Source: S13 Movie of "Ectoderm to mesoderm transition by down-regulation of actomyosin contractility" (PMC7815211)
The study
The authors compare ectoderm and mesoderm of the early Xenopus gastrula, as single cells and as tissue pieces, and test how regulators of the Rho–Rock pathway, which controls actomyosin contractility, affect cell and tissue behaviour.

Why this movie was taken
It belongs to a tissue spreading assay. Embryos were injected with a morpholino against Rnd1, a small GTPase that antagonises RhoA. For morpholino experiments, mesoderm was cut from the dorsal lip before involution, left about 45 min to heal and round up, then placed on fibronectin-coated glass. Single panel: bright field (grey) merged with blue fluorescence; blue is Hoechst-labelled nuclei, as stated for another movie of this series. 10× objective, one frame every 2.5 min; the printed clock (h:min:s) runs from 00:00:00 to 02:52:30. A scale bar is drawn but its length is not stated for the movie. Control mesoderm is in a separate movie.

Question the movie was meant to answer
How does a mesoderm explant with reduced Rnd1 behave on fibronectin over about 3 h, in its outline and area, and in how its cells are arranged relative to each other?

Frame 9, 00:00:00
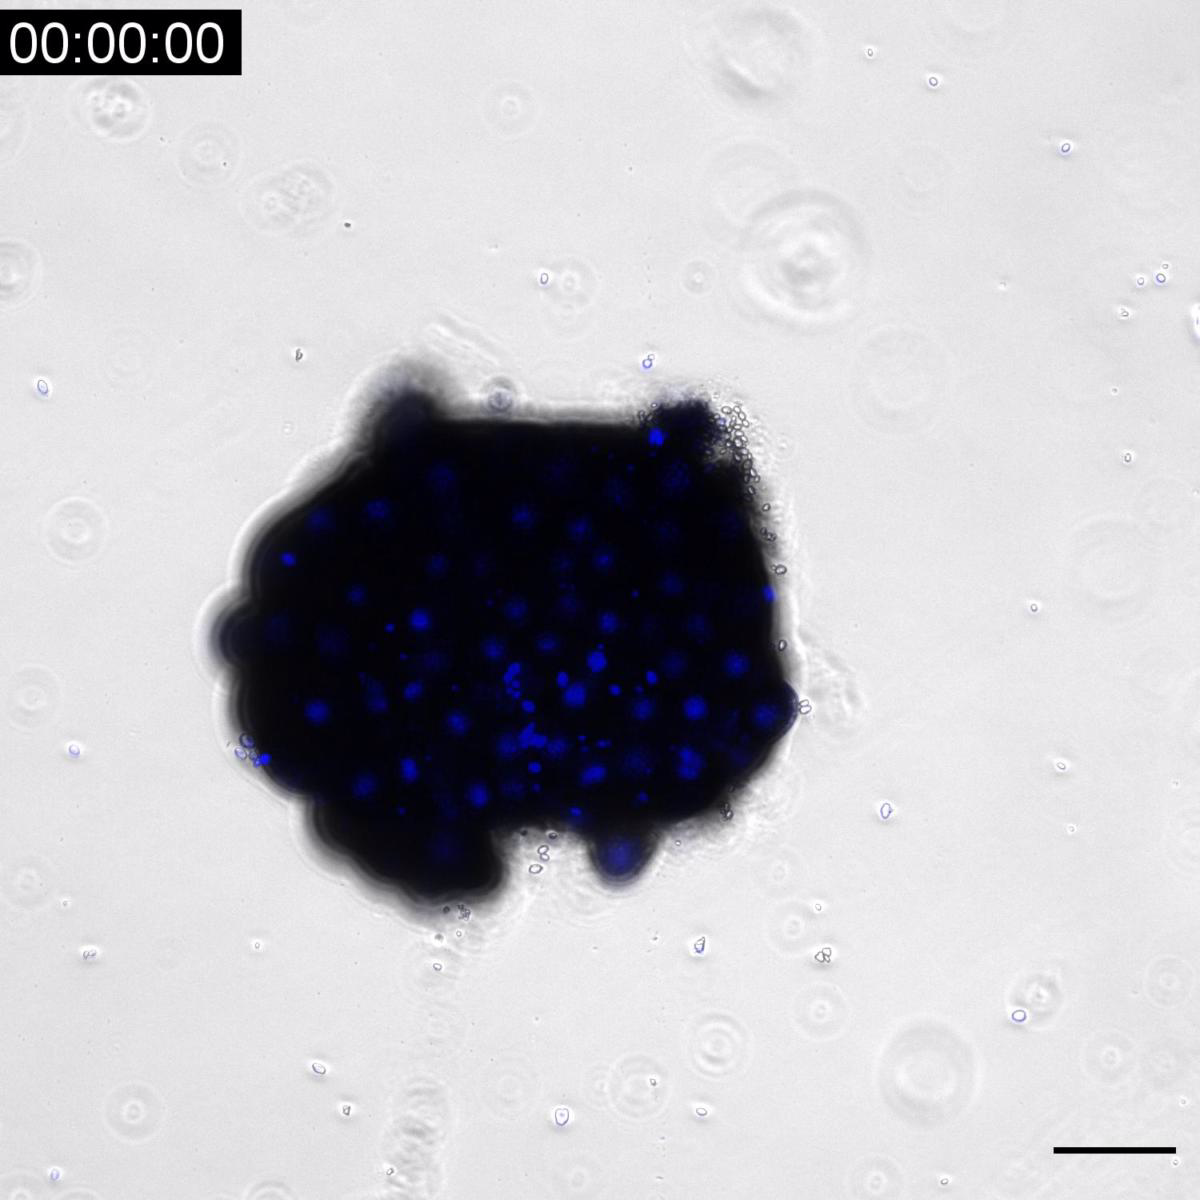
The explant is a piece of dorsal mesoderm, taken before it would have rolled inward at gastrulation. Its cells are large and packed with yolk, so the thick tissue blocks the transmitted light and individual cells show mainly through their Hoechst-labelled nuclei. In the embryo, such cells hold together through cadherins while binding fibronectin through integrins, extending protrusions and exchanging neighbours as the tissue moves. All of this depends on keeping RhoA–Rock–myosin contractility moderate: too much cortical tension rounds cells up and opposes spreading. Rnd1 normally restrains RhoA, so its depletion should raise contractility, and the experiment asks whether the tissue can still spread and rearrange on fibronectin.

At the start, the explant is still a compact, thick mass. Its margin is lobed, and rounded cells bulge from it, including one at the lower edge with its nucleus visible, as expected of cells not yet flattened onto the substrate. No broad, thin sheet of cells surrounds it; the faint material beside parts of the edge could be thin protrusions or residue. Nuclei are scattered through the tissue. Smaller, brighter Hoechst bodies cluster near its middle, perhaps condensed or fragmented nuclei from damaged cells, and refractile granules at the edge are probably yolk platelets released by dissection. Any effect of Rnd1 loss cannot yet be judged.

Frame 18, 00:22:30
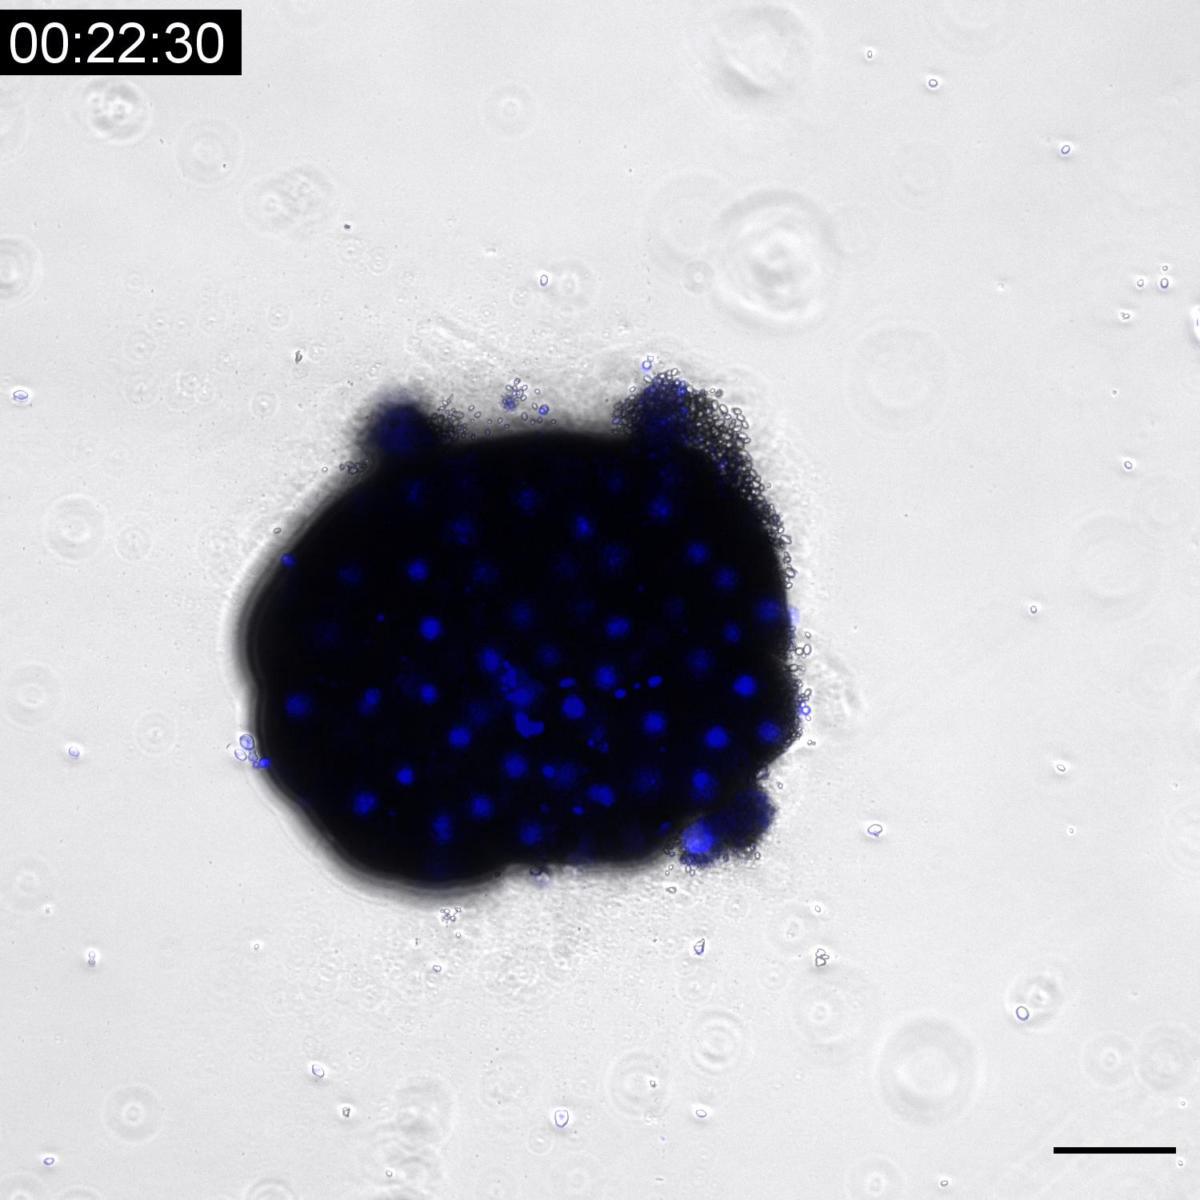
Over these 22 minutes the explant rounds up instead of spreading. The bulging cells along one flank are drawn into a smoother margin, and the notch beside the protruding lower cell fills in as that cell is absorbed into the outline, mostly after about 15 min. The dense mass does not enlarge and its lobed flank pulls inward slightly, while most nuclei keep their neighbours, so there is little sign of cell exchange. Cadherin adhesion and cortical actomyosin tension probably act together to minimise free surface. Excess RhoA activity after Rnd1 loss could strengthen this, but freshly cut control tissue also rounds up, so this is not yet specific.

A few cells do not join in. Two knobs persist on the opposite margin, and granules, probably yolk, accumulate by one of them. A bright Hoechst-stained body emerges at the lower corner at about 10 min, suggesting a damaged or shed cell. The faint granular halo may be cell debris; no clear lamellipodial sheet is visible.

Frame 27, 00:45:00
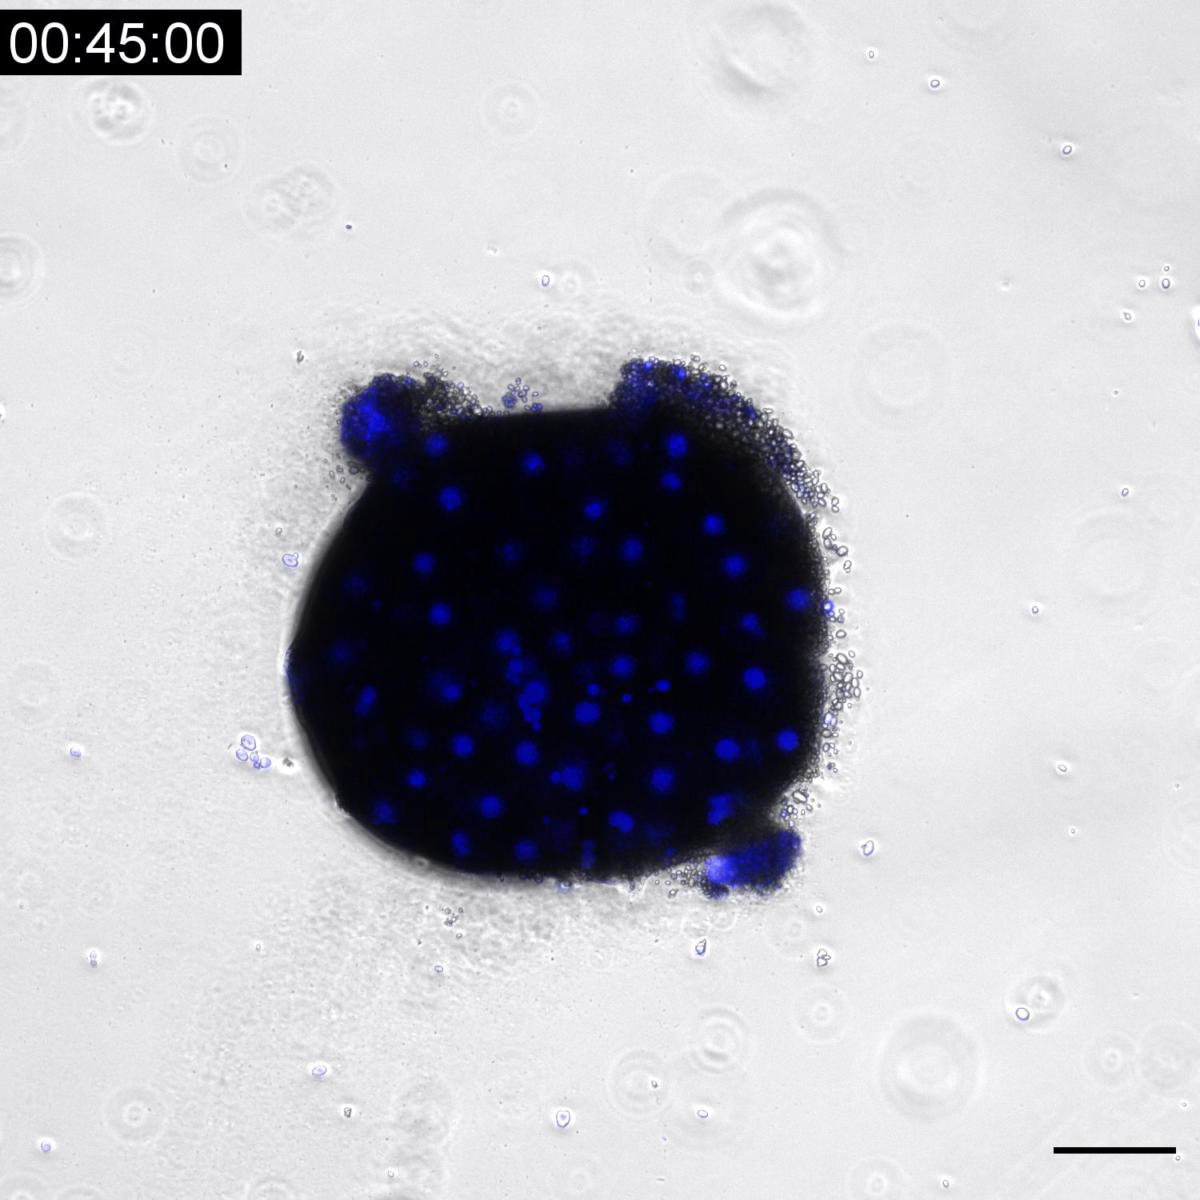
The explant reshapes without gaining ground: the silhouette stays about the same size while one flank steadily withdraws, leaving a debris cluster behind on the glass, and the opposite flank moves outward. The remaining indentation in the lower margin smooths out. Where the withdrawing rim was blurred and probably overhanging, it now looks sharp, so the dome may be settling onto fibronectin. Nuclei move modestly apart along one axis with almost no change along the other, and mostly keep their neighbours. That fits a coherent tissue deforming or flattening at its underside rather than cells intercalating. High cortical tension after Rnd1 loss could hold the edge in, but this movie alone cannot show that.

The marginal knobs now look more like damaged cells being excluded than cells spreading. One turns granular and brightly Hoechst-stained after about 35 min, and the lower one is pushed further out. Loose yolk-like granules extend along the neighbouring flank, with no clear lamellipodia.

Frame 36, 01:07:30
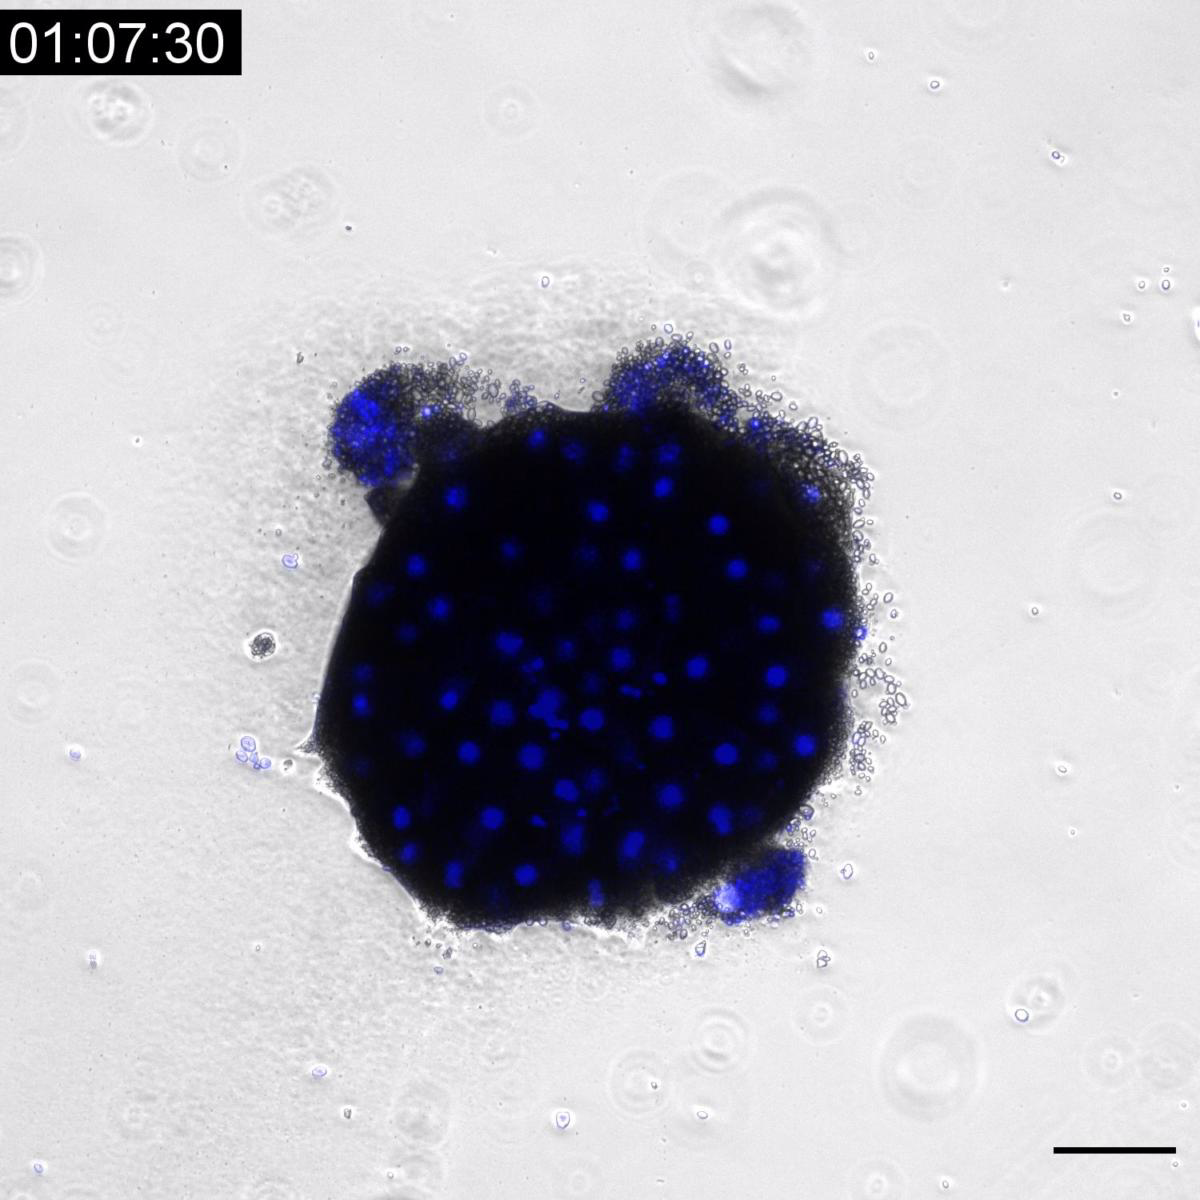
The explant now grips fibronectin at its margin and starts to gain ground, though unevenly. From about 50 min, small bright, ragged protrusions appear along the lower and lower-left edges, and the smooth outline becomes angular. The left flank is drawn out to a point by 55 min, then snaps back between 55 and 60 min, ending behind its starting position with only a short spike still held. As it recoils, a small yolk-filled fragment with no detectable nucleus first hangs on a narrow stalk, then is left behind as a round body on the glass. One adhesion there therefore held more firmly than the cell cytoplasm behind it. The lower and right edges meanwhile advance, so the footprint grows by just under 10%. Straight stretches between pointed corners suggest a contractile edge under tension between adhesions. Probably the protrusions form but cannot all hold against that pull, as excess RhoA–Rock activity would predict, though normal mesoderm might also retract at times.

Nuclei near the advancing edges move outward while most keep their neighbours, so the tissue still deforms coherently, with little intercalation.

The two upper knobs loosen into granules with scattered Hoechst signal, and granules spread along the adjoining flank, consistent with dying cells releasing yolk.

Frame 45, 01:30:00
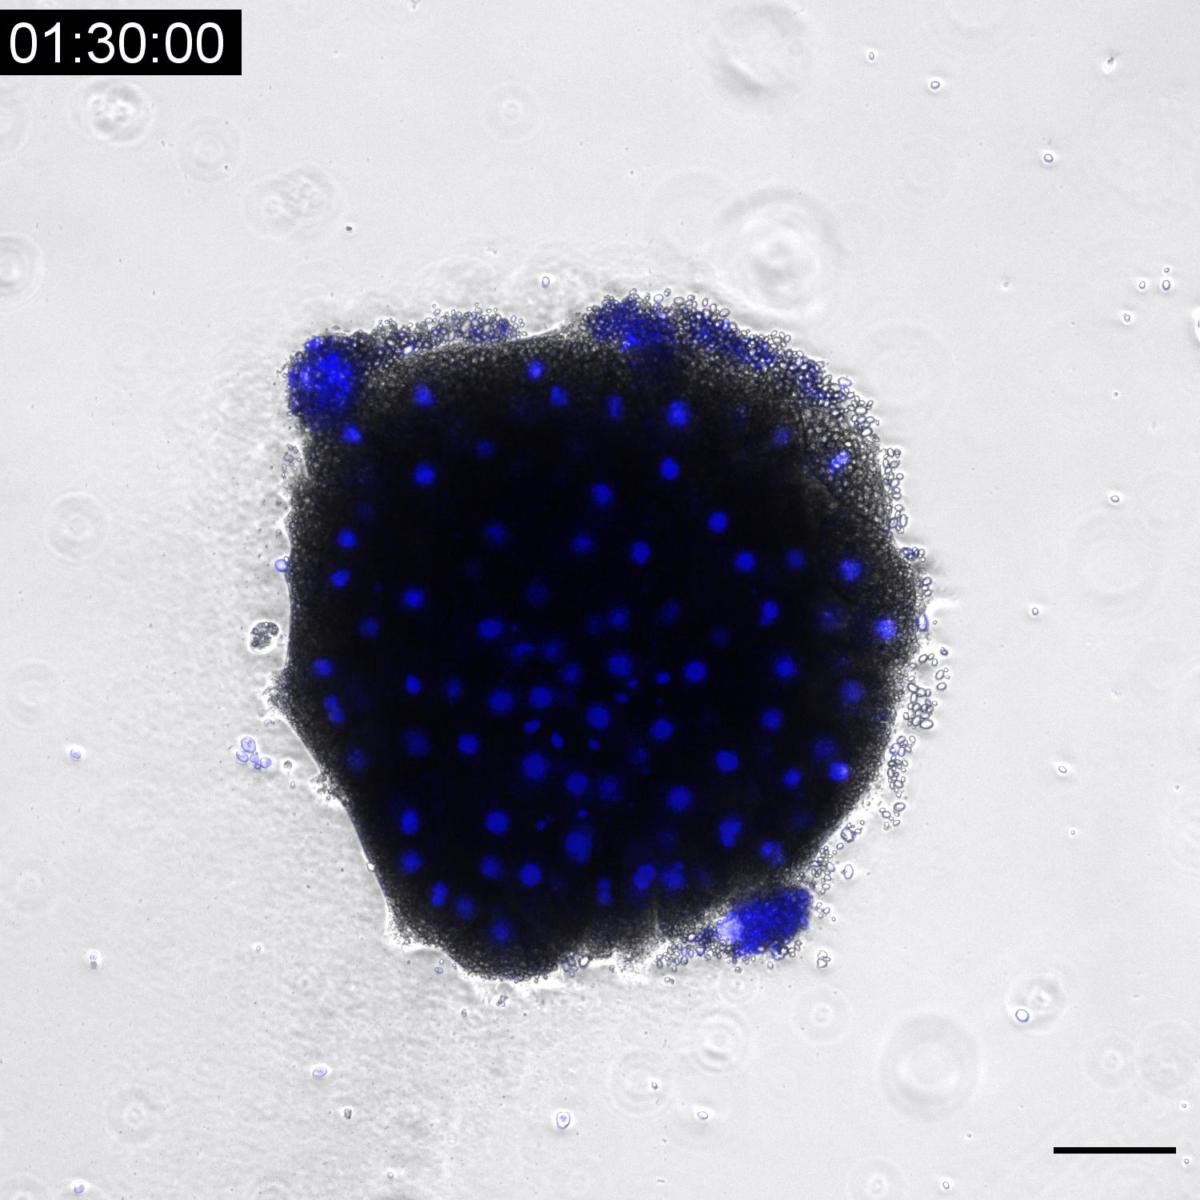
The explant now spreads in earnest: its margin advances on most sides, and the footprint grows by roughly a third. By 01:15 the tissue has filled the notch beside one upper knob, and from about then a translucent rim appears along the top, later around most of the edge, with yolk granules resolvable in it. Cells there are therefore thinning onto fibronectin, probably pulled by integrin-anchored protrusions. The damaged knobs are carried outward with the front.

Nuclei near the upper and side margins move far outward, while central ones hardly move, so spreading is driven mainly from the edge. Most tracked nuclei keep their neighbours. Extra nuclei appear near the rim, probably because thinner tissue exposes deeper cells, though cells intercalating from above could contribute.

The lower-left flank lags: its ragged protrusions give way to a straight edge stretched between held points, consistent with local tension. Even so, contractility after Rnd1 loss does not block spreading, which weakens my earlier suggestion that protrusions cannot hold against it.

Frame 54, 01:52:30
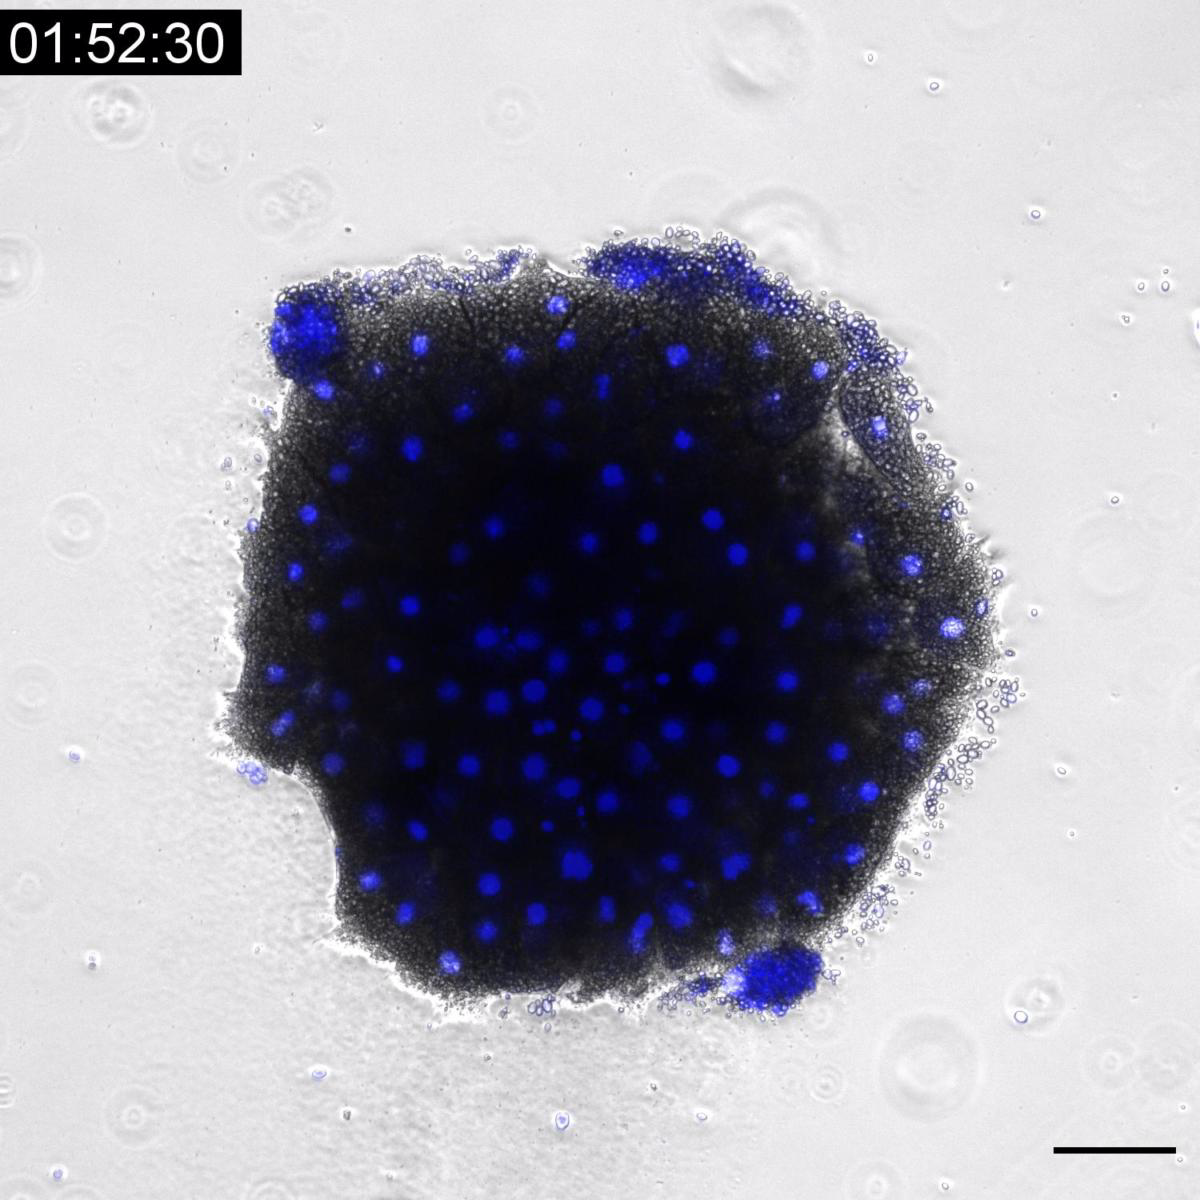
The explant keeps spreading, its footprint growing by about 30%, and now thins enough to reveal individual marginal cells. Marginal nuclei travel far outward, those around them move less and central ones hardly at all, while most tracked neighbours stay together. The tissue is thus stretched outward by traction at its rim on fibronectin, with little clear intercalation.

A cleft develops along the upper right margin. Cell boundaries appear there from about 01:40, and by 01:52 a bright, translucent strip lies behind an elongated marginal cell whose nucleus and outline are distinct. That cell is probably being pulled from its followers, with traction and cortical tension locally exceeding cadherin adhesion. Yolk granules still show through the strip, so a thin stretch of tissue probably still bridges it.

On the left flank the yolk-filled fragment torn off earlier changes shape, meets the advancing margin at about 01:32 and is taken in or covered by 01:42. Its shape changes suggest that it kept a working cortex, and its contact with the front suggests that it still adheres to its parent tissue.

At the lower left, the straight edge becomes a concave arc as the cells on both sides advance and the stretch between lags. This supports a taut edge held between adhesions: tension shapes the front without stopping it.

